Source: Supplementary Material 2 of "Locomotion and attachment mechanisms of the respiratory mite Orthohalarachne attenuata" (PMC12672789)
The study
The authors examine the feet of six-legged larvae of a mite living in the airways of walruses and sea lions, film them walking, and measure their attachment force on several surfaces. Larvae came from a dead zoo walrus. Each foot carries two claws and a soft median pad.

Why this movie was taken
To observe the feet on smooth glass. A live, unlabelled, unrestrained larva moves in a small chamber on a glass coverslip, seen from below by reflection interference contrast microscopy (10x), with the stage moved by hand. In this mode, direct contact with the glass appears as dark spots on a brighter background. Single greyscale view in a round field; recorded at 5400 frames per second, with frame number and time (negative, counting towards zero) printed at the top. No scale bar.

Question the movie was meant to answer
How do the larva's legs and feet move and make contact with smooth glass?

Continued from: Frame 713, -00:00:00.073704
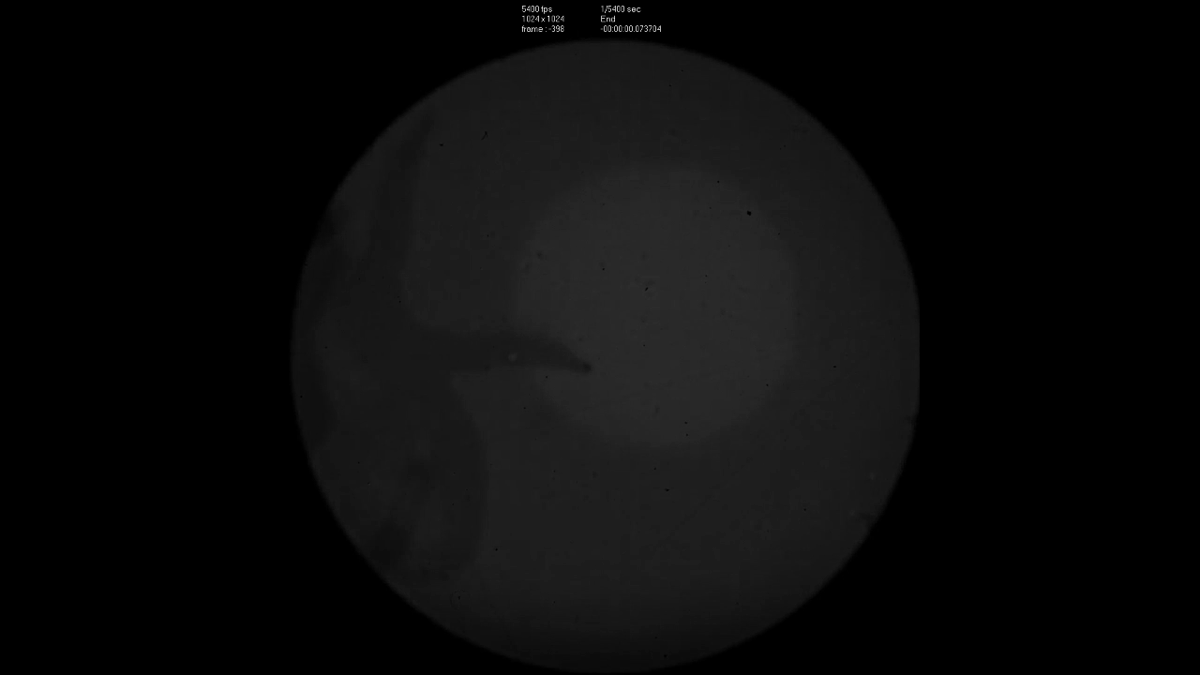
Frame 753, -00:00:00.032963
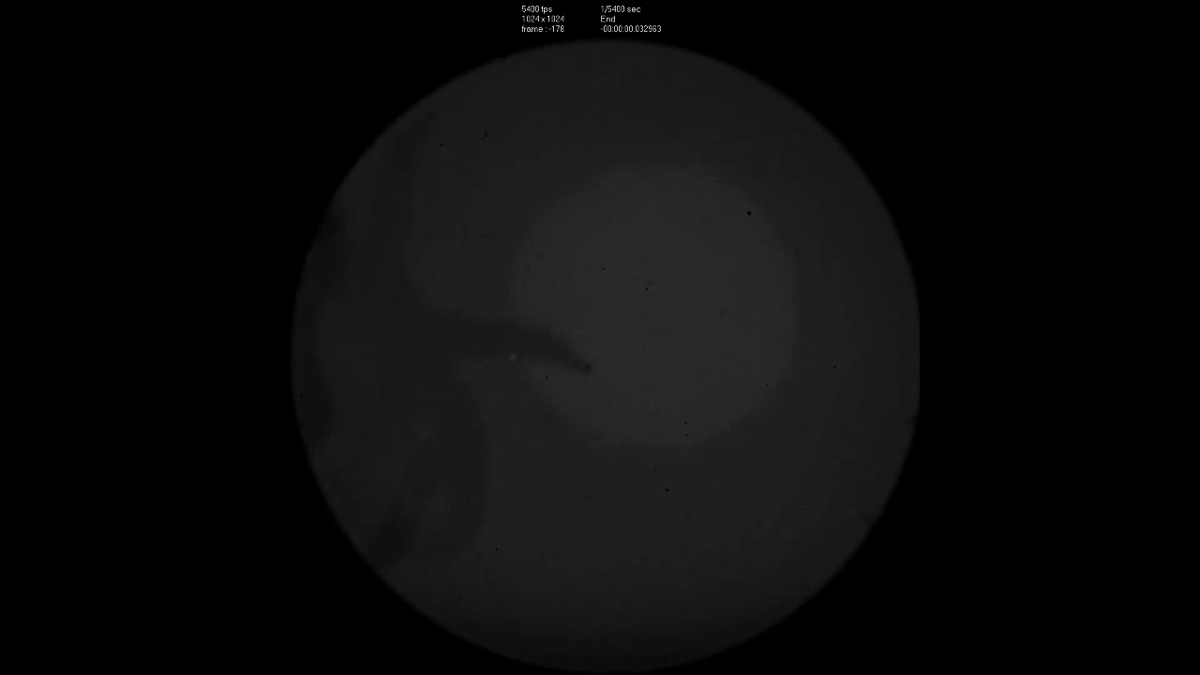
The larva keeps hauling its body past the planted rear foot, and the middle leg ends its swing and lands. Over about 41 ms the rear foot's dark tip stays beside the unmoving pale mark, while its leg base and the body's hind margin advance smoothly. The shaft now slopes more steeply back to the tip, so the pad probably still resists shear after roughly 215 ms of stance, with the terminal joint taking up the rotation.

The middle tip shifts only a few pixels and, about 8-12 ms into the interval, gains a small dark spot that then stays in place while its leg base moves forward. This is the touchdown, faint because it lies at the dim field edge. The swing therefore lasted about 95-100 ms, somewhat longer than this leg's previous one of roughly 80-85 ms.

In the previous step, the rear foot lifted about 110-120 ms after the middle foot landed, so its continued hold now fits that overlap. Fine bristles trail behind the hind margin. The shifting light and dark shapes beneath the body are body structures passing over a fixed shadow, and no opposite-side contact can be read there.

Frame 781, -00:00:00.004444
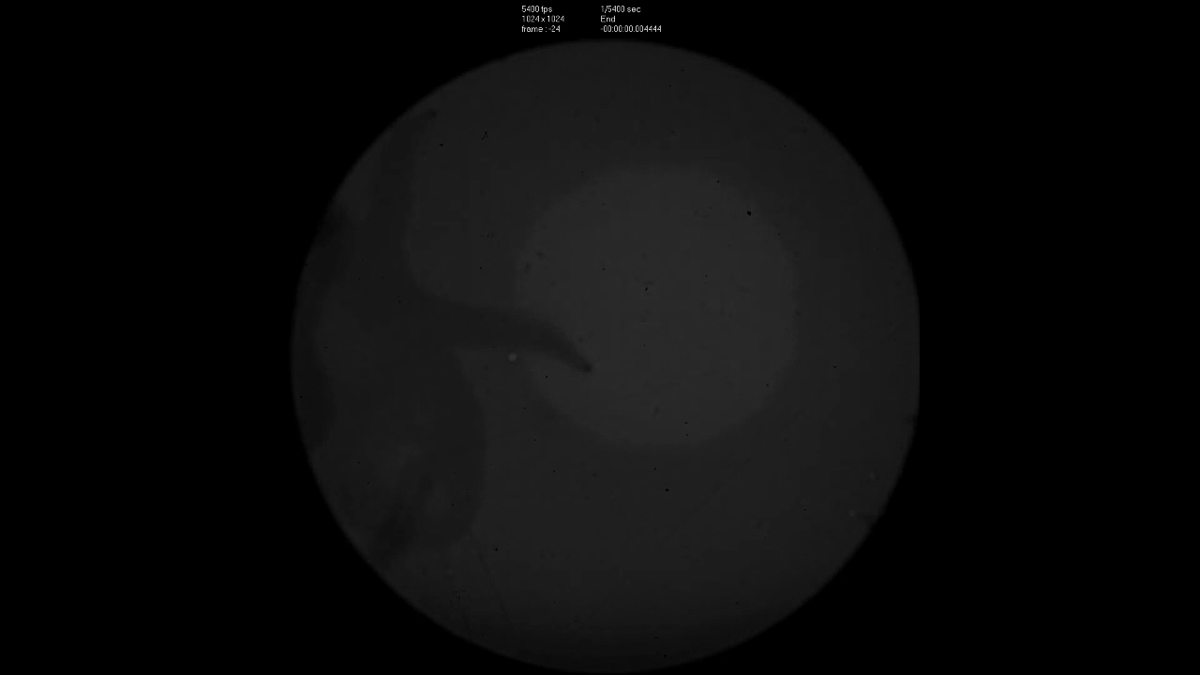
The larva keeps its middle foot down while the rear foot still holds, the overlap seen before the earlier rear-foot release. The middle tip moves by only a pixel or two, and the small dark spot it gained about 30 ms before this interval persists and looks slightly stronger. Pad contact is therefore probable, although the spot is faint at the dim field edge.

The rear foot keeps its compact spot beside the unmoving pale mark after roughly 245 ms of stance, already longer than its previous stance of about 210 ms. Its leg base and the body's hind margin advance a little farther, and the shaft arches more toward the foot, so the pad probably still resists shear while the joints take up the rotation. The spot has not faded as it did before the previous rear release, so unloading has not visibly begun. The middle foot has been down for only about 60 ms, against about 110 ms before that release, so the hold is not unusual. The recording is almost over, and whether this foot lifts next is not shown.

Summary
The larva walks by pulling its body past feet that hold the glass, then releasing and swinging them forward one after another on the side in view. The first leg reaches through the air from about -0.80 s, its tip settles near -0.72 s, and a compact contact spot builds up by about -0.65 s. Its foot holds while the leg folds, and releases near -0.405 s. The rear leg swings in and lands right beside the middle foot near -0.555 s. The middle foot releases near -0.54 s, lands near -0.46 s, holds for roughly 300 ms, releases near -0.16 s and lands again near -0.06 s. The rear foot releases near -0.35 s after about 210 ms, stops near -0.25 s and still holds at the end, after roughly 245 ms. Swings of middle and rear legs last about 80-100 ms.

Planted tips follow the marks on the glass, so body progress is real and slip is small or absent. Flexor muscles probably pull, haemolymph pressure probably helps extend swinging legs, and the pad probably grips with a yielding terminal joint, though neither muscles nor pressure are visible.

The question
The movie answers this partly. Leg motion on one side is clear: feet swing diffuse and airborne, brake, stop, gain a small dark spot, hold while the leg arches past them, then let go within milliseconds. The frame at -0.410 s shows three planted feet, and the one at -0.186 s shows the middle and rear feet planted together. The last frame shows the rear foot still on the spot it held at -0.186 s. Contact itself is less clear: spots are only a few pixels wide and blurred, so pad and claws cannot be separated, and contact area, fluid film and peeling are unresolved. Pad contact is still the likelier reading, because elongated sheaths cover most of the larva's claws when the pad is expanded [PMC11292120]. On the opposite side only a front leg is seen, and its foot stays out of view. The blurred bar beneath the body and the shadows at the field edge are fixed to the glass and are not legs, so a full gait is not established.

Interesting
1. Three times, a foot lifted only after the one behind it was down, with delays of about 10-20, 50 and 85 ms. The lift-offs run from middle to first after the rear foot lands, as in the back-to-front stepping of stick insects, where the rear leg's touchdown unloads its neighbour [PMC5740276]. The order is clear, but causation is a guess from three cases. Filming all six feet over many steps, and delaying or removing one foothold, would test it.

2. Feet stop before they darken. The first and rear feet stood still for about 20-50 ms before a distinct spot formed, while the middle foot needed about 10 ms, and the rear spot faded for tens of milliseconds before release. Contact may grow and shrink with load. The ends of the legs also hook as the body passes, and the first leg's hook opened before release, so a compliant terminal joint may delay peeling and then help it. I am moderately sure of the timing and posture, less of the function; focus could contribute. Higher-magnification contact imaging with a synchronised side view and force plate would test it.

3. The rear foot first landed about one spot-width from the still-planted middle foot, but later landed well short of it. Close placement may be incidental to step length, or a way to use proven ground. I am unsure. Foothold maps on glass with patches of weak adhesion could tell.

